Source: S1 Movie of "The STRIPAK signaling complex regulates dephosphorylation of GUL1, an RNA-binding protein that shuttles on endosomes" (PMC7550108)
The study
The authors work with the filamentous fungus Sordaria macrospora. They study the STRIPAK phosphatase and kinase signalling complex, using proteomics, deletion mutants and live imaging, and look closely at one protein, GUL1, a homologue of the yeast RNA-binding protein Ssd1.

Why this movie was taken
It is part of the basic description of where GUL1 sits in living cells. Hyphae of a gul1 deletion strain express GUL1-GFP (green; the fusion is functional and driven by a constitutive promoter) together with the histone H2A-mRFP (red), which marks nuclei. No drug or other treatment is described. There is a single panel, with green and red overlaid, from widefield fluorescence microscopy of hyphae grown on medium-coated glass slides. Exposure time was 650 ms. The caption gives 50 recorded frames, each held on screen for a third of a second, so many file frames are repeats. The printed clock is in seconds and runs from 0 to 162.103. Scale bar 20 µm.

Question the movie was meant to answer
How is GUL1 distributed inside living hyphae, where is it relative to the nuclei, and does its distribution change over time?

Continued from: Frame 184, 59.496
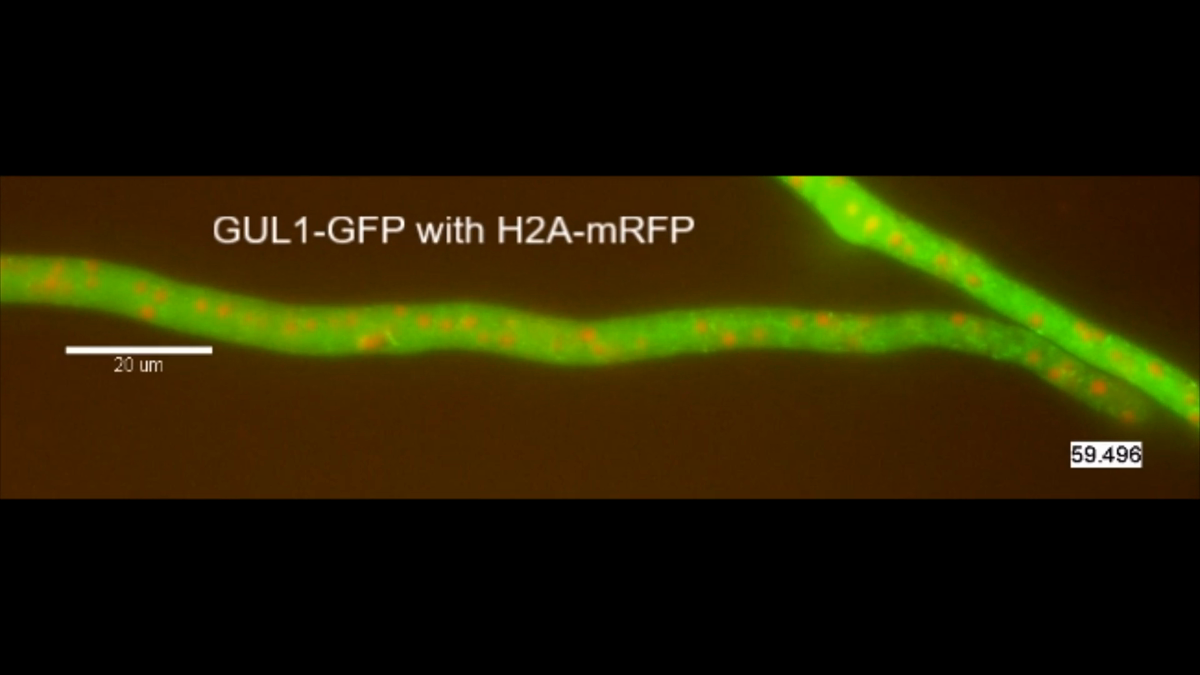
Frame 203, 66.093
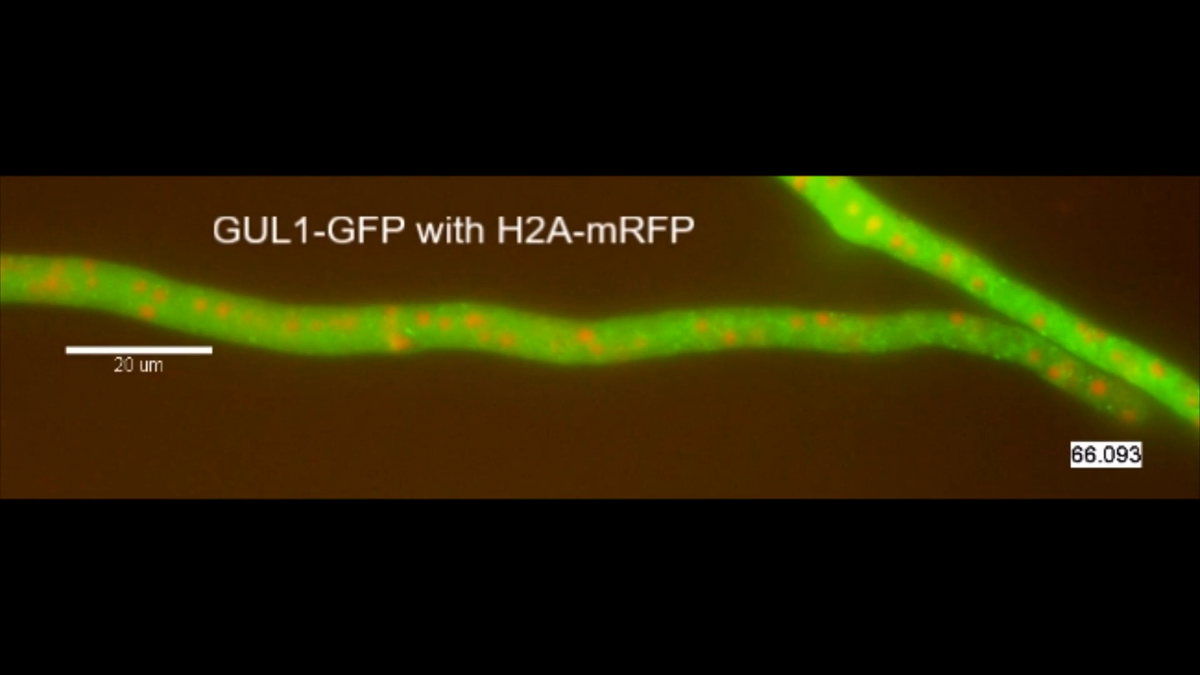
The nucleus, or overlapping pair, on the lower wall of the dimmer hypha speeds up after its slow step. It advances roughly 4 µm toward the tapered end, at about 0.6 µm/s, while most nuclei ahead barely shift, which again favours selective motor pulling over flow. A bright GUL1 punctum moves with it, about 2 µm from 60 to 66 seconds, staying at the leading, inner side of the nucleus. One particle accompanying the same nucleus over several exposures suggests attachment or a shared track rather than chance passing. H2A-mRFP then forms a band across the tube, joining this nucleus to signal near the opposite wall. Nuclei may be lining up or stretching there, perhaps against an obstacle such as a septum, but no cross-wall is labelled.

In the brighter hypha, one nucleus below the bulge creeps away from it by about 0.7 µm while the tight cluster hardly moves.

Most other GUL1 stays diffuse. Puncta stand out more sharply in both hyphae at the end, and about half of those near the tapered end keep their places. Sharper focus could explain their clarity, so assembly remains unproven.

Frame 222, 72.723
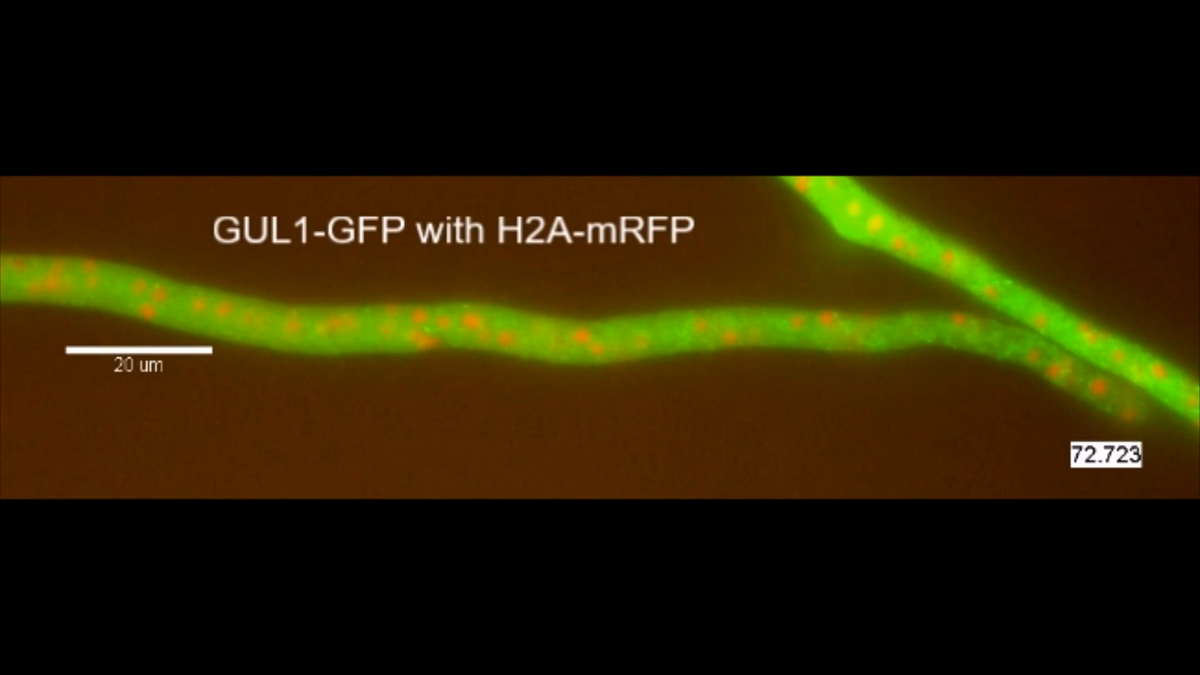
The travelling nucleus, or overlapping pair, on the lower wall of the dimmer hypha keeps going toward the tapered end at a steady pace, covering about 2 µm in each half of the interval. It passes beneath a nucleus that hardly moves, so selective pulling, probably by microtubule motors, still explains this run better than flow. The H2A-mRFP band behind it breaks up as it leaves, so the band was more likely a brief alignment or stretching than nuclei blocked at a septum.

The bright GUL1 punctum moves on with the travelling nucleus, by about 2.5 µm, and passes through the gap between it and the resting nucleus above. Having kept close for about 20 seconds and several micrometres, it probably rides with the nucleus or on the same track, although neither link is labelled.

In the brighter hypha, one nucleus below the bulge advances roughly 2 µm away from it while most others shift by 0.3 µm or less. Individual transport therefore probably operates here too, on top of very weak drift.

Elsewhere GUL1 stays mostly diffuse. About 60% of the fine puncta near the tapered end keep their places and the rest change around still nuclei, consistent with a mix of held and moving particles.

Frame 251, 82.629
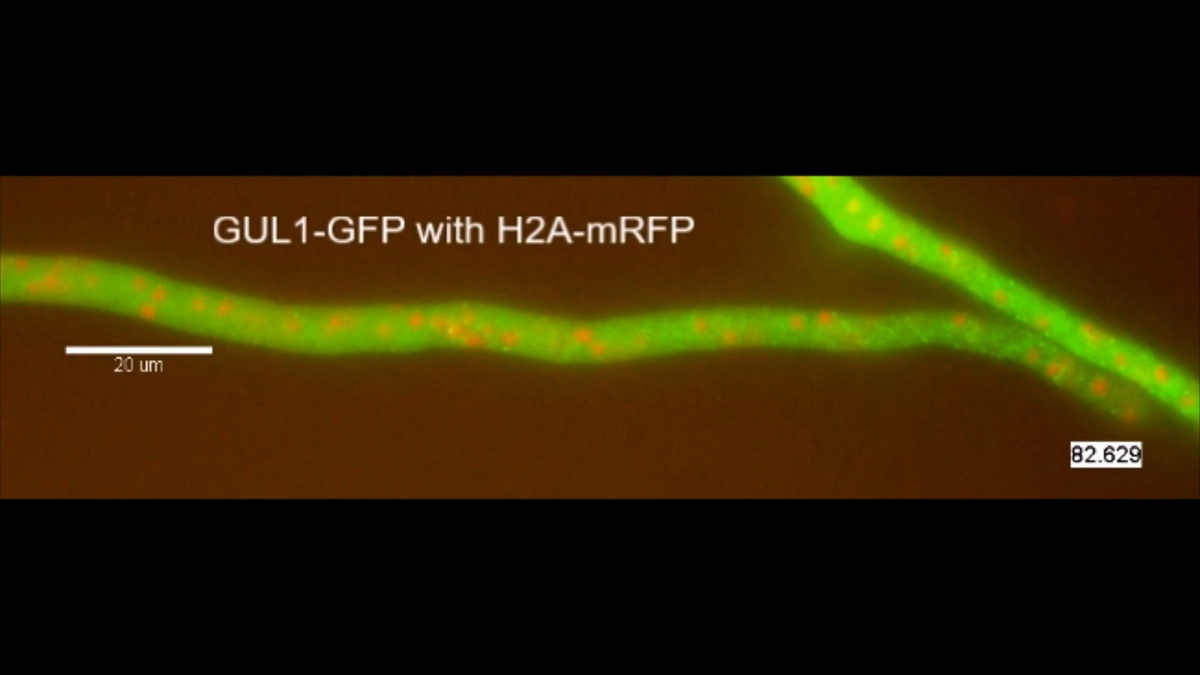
Nuclei in the middle of the dimmer hypha crowd together as the lower-wall travellers push in among them. By 76 seconds the travelling signal resolves into two nuclei in tandem, and the leading one advances about 6–7 µm toward the tapered end over the interval, at roughly 0.65 µm/s, keeping near the lower wall. H2A-mRFP again forms a cross-wise band by 79 seconds, farther along than before, which loosens into an oblique chain. A recurring band that shifts with the travellers suggests nuclei squeezing past one another under motor pulling rather than stopping at a septum, although crowding makes identities uncertain. Nuclei at the tapered end stay still.

In the brighter hypha, one nucleus moves about 1.7 µm away from the bulge, nearly all of it in the first two steps, and then slows. Those farther along gain about 0.6 µm, and the bulge nuclei barely move, so transport stays uneven.

GUL1 remains mostly diffuse. A bright punctum is still visible among the crowded nuclei at 79 seconds, but it can no longer be assigned to one of them. Puncta sharpen in the narrowing stretch and along both hyphal edges, probably partly through focus, and somewhat under half keep their places.

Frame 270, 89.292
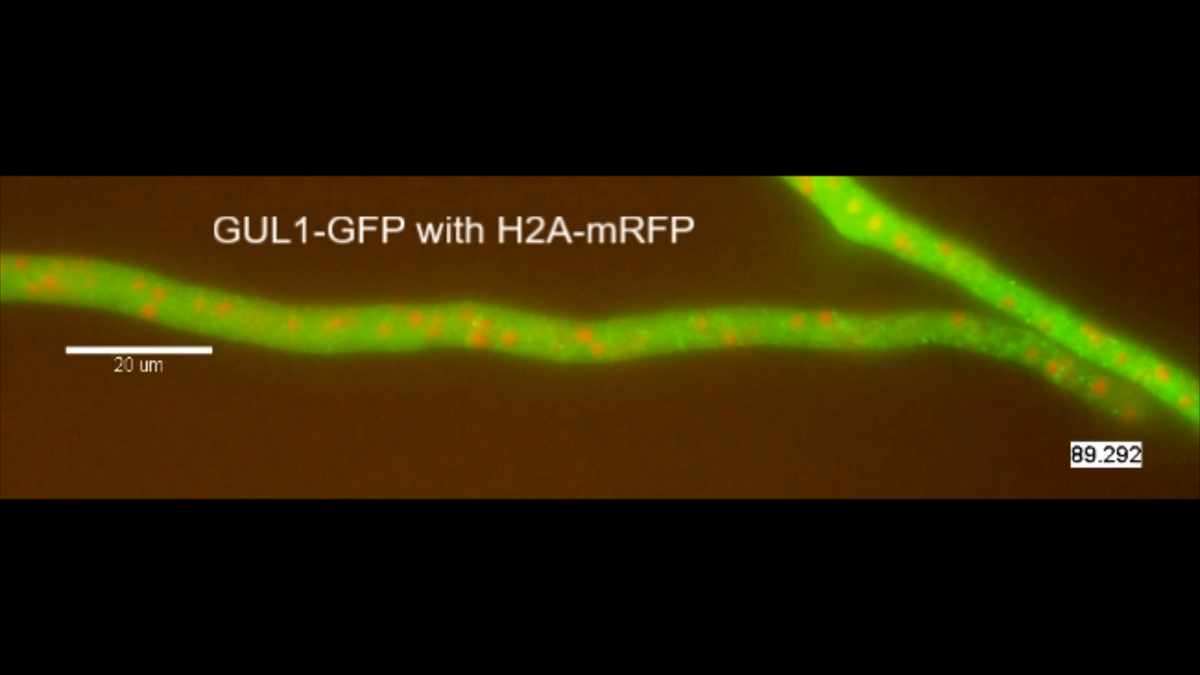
The crowd of nuclei in the middle of the dimmer hypha is dispersing. The oblique chain first draws together into a short cross-wise H2A-mRFP band by 86 seconds, then opens into separate nuclei, one near the upper wall and others lower down, spread over a few micrometres. The leading part advances less than 1 µm, so the fast run has slowed. This fits nuclei sliding past one another under separate pulls, probably from microtubule motors, and the band's repeated break-up makes a septum less likely. Their crowding means the travelling nucleus can no longer be identified with confidence. Nuclei on either side, including those at the tapered end, hold still.

In the brighter hypha, one nucleus between the bulge and the tight cluster advances about 1.3 µm away from the bulge, mostly in the second half, while most others barely move. That nucleus is therefore probably pulled individually; any bulk flow is very weak.

GUL1 stays mostly diffuse. Fine puncta change in part, but about half of those near the tapered end keep their places, and one beside the last nucleus there stays in all three exposures. Some particles may therefore be tethered, though not necessarily to nuclei.

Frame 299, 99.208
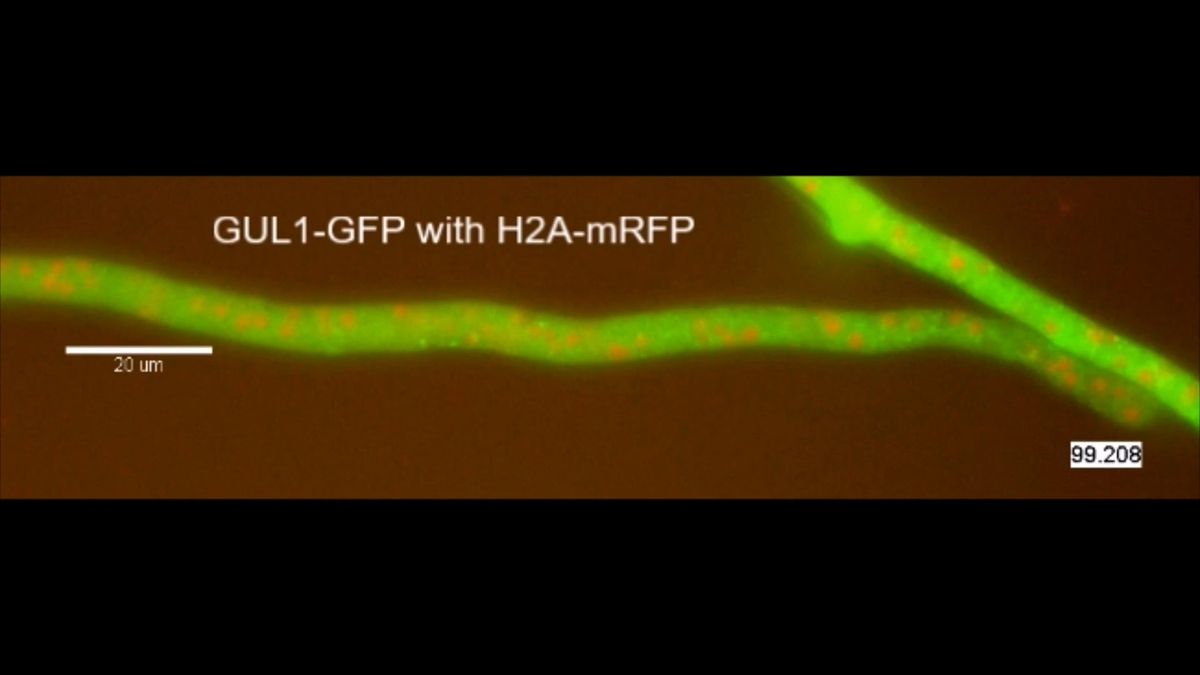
Most nuclei in both hyphae stay put until about 96 seconds, but selective transport goes on: the leading mid-hypha nuclei of the dimmer hypha gain 1–2 µm toward the tapered end, and one nucleus in the brighter hypha advances about 1.5 µm away from the bulge past resting neighbours. Then, within a single 3.3-second step, nearly every nucleus seems to be replaced by others in new positions. The bulge nuclei fade, several appear along the narrowing stretch where one had dominated, and the outlines of the bulge and tapered end broaden.

Transport could hardly rearrange both hyphae at once, including nuclei that had been resting, so this is most likely a change of focal plane. It still informs the biology: nuclei lie at several depths, and any single plane undercounts them. Positions cannot be linked across this step to give speeds.

GUL1 stays mostly diffuse. In the narrowing stretch and tapered end the puncta are about as numerous as before but in new places, so each depth has its own set of particles and the replacement says nothing about assembly or loss. A few bright ones appear along the lower edge of the middle stretch, close to the cell periphery.

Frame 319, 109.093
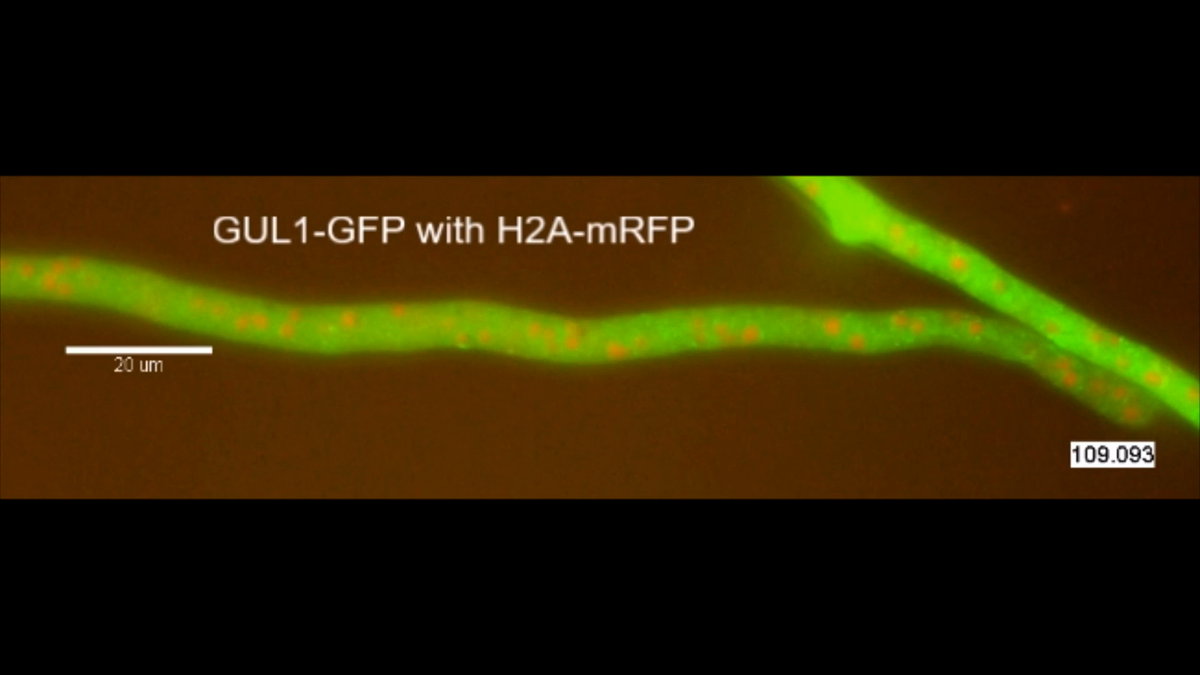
With the focal plane steadier, the dimmer hypha again shows brisk selective nuclear transport. One mid-hypha nucleus slides about 3.5 µm toward the tapered end over 10 seconds. Another, beyond the bend, runs about 8 µm the same way along the upper wall at roughly 0.75 µm/s, passing resting nuclei and briefly merging with one. Both fit individual motor pulling, probably along microtubules. Nuclei at the tapered end hold still, so their new arrangement has lasted, supporting a focal shift at 99 seconds rather than sudden transport.

In the brighter hypha, one nucleus travels about 3 µm away from the bulge at 0.3 µm/s while the bright nucleus behind it hardly moves; most others shift by 0.2–0.8 µm. The GUL1-GFP pattern there is nearly static, so that run is individual transport, not flow.

GUL1 stays mostly diffuse, with fine puncta visible throughout the narrowing stretch, nearly half of which keep their places. One at the brighter hypha's outer edge, beside a nuclear pair, persists through all exposures with little movement, suggesting that some particles are long-lived and perhaps tethered at the cortex. Bright GUL1 spots also gather at the lower edge of the dimmer hypha's middle stretch, against a nucleus pressed to that wall.

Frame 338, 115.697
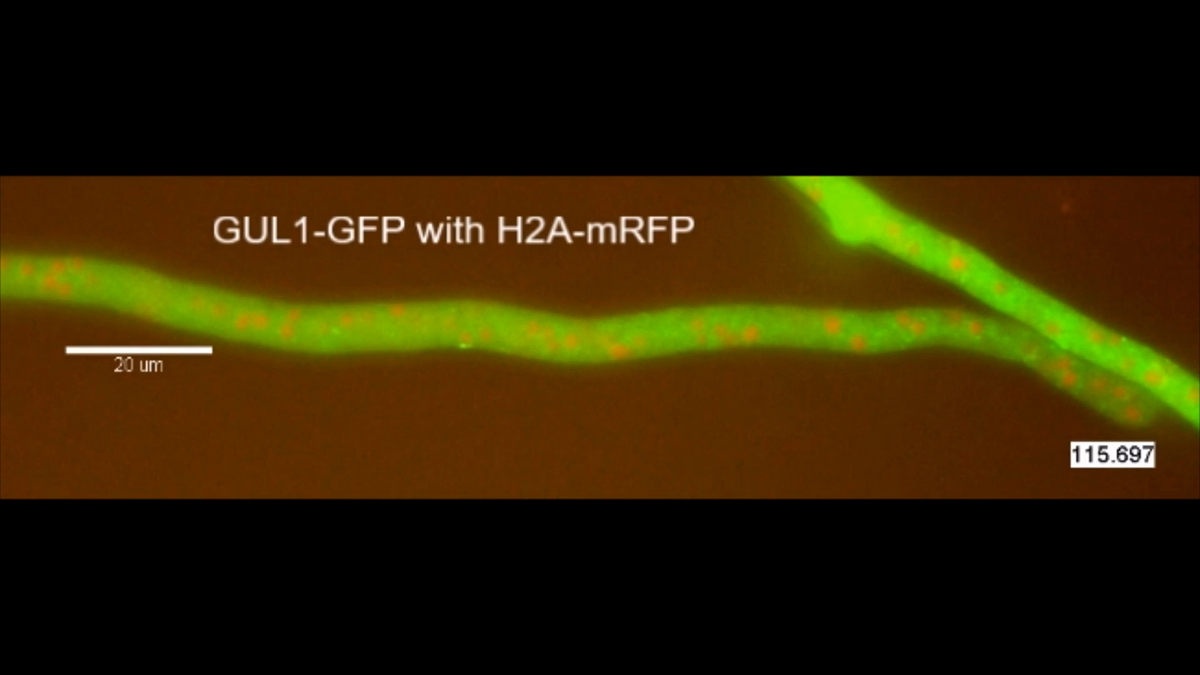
Most nuclei in both hyphae rest over these 6.6 seconds, but two in the dimmer hypha keep running toward the tapered end. The upper-wall nucleus beyond the bend probably gains another 4–5 µm, still near 0.7 µm/s, as it slips past parked neighbours, and the mid-hypha one gains about 2.5 µm. Local motor pulling, probably along microtubules, remains the best explanation, because nuclei at the tapered end and alongside the runners hold position.

In the brighter hypha, nuclei move by only a few tenths of a micrometre at most and the GUL1-GFP pattern is static, so any bulk flow is negligible.

GUL1 stays mostly diffuse. The punctum beside the brighter hypha's nuclear pair remains at its outer edge, extending its lifetime and supporting possible tethering at the cortex. The spot at the lower edge of the dimmer hypha's middle stretch brightens and creeps about half a micrometre toward the tapered end together with the nucleus it borders, so this GUL1 particle may be linked to that nucleus; focus could still explain the brightening. In the narrowing stretch a little under half of the fine puncta keep their places around still nuclei, so particle mobility probably varies.

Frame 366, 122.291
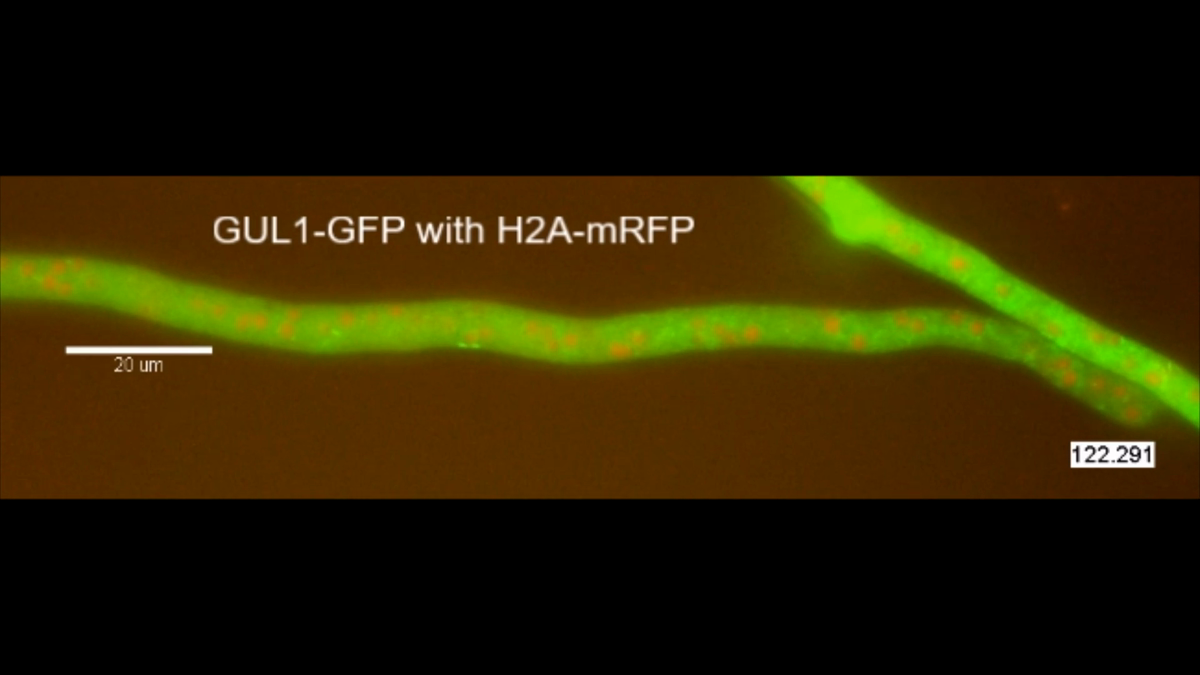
Most nuclei are parked in both hyphae, with transport confined to a few. In the dimmer hypha a faint nucleus probably continues past the bend toward the tapered end by about 4–5 µm, though it weaves through a crowd, and the nucleus at the lower edge of the middle stretch creeps about 0.8 µm the same way. In the brighter hypha, one nucleus creeps about 0.4 µm away from the bulge, but the pair farther along stays still, so any bulk flow is negligible.

GUL1-GFP remains mostly diffuse. The spot at the lower edge of the dimmer hypha's middle stretch becomes a short, broken streak about 2–3 µm long by 122 seconds, squeezed between the wall and the creeping nucleus and extending to both sides of it. Several particles gathered around one nucleus at the cortex, perhaps on the cytoskeletal track that moves it, fit this better than growth of a single particle; movement during the exposure or neighbours coming into focus could add to it.

The punctum beside the brighter hypha's nuclear pair still holds its place, supporting tethering. Fine puncta also become visible at the tapered end, one beside a resting nucleus, but focus or chance proximity could account for that.

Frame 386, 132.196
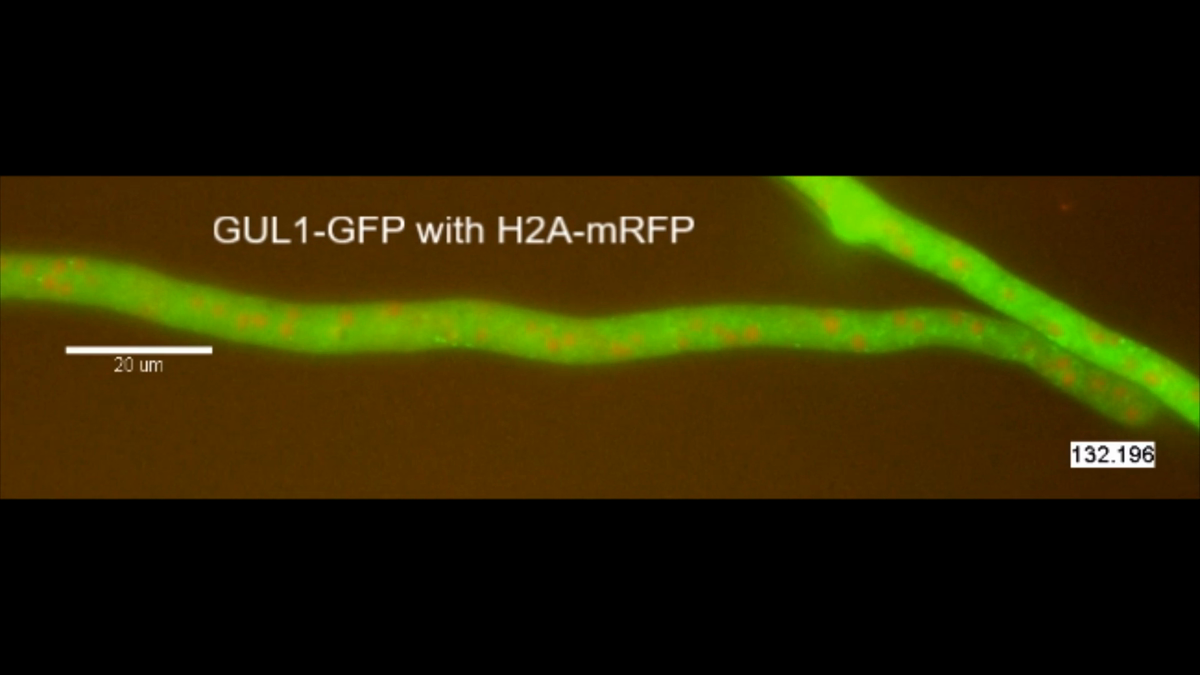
The lower-edge nucleus of the dimmer hypha's middle stretch reverses and takes its GUL1 spots with it. Having crept toward the tapered end, it now moves about 2.5–3 µm the other way, and the GUL1-GFP streak resolves into small spots, the brightest moving the same way and leading the nucleus by about 2 µm. This favours several particles near the cortex over one growing body, and shared travel after a reversal suggests that they are attached to the nucleus or use the same cytoskeletal track. Separate particles entering and leaving focus are now a weaker explanation.

Other nuclei are transported singly too: the faint runner beyond the bend probably gains another 6 µm toward the tapered end before slowing, and two mid-hypha nuclei shift about 2 µm that way. Nuclei at the tapered end hold their places. In the brighter hypha one nucleus creeps 1 µm away from the bulge while the rest hardly move, so bulk flow remains negligible.

The punctum beside the brighter hypha's nuclear pair stays put, further supporting tethering. In the narrowing stretch more than half of the fine puncta keep their places. Most GUL1 remains diffuse, without clear net assembly.

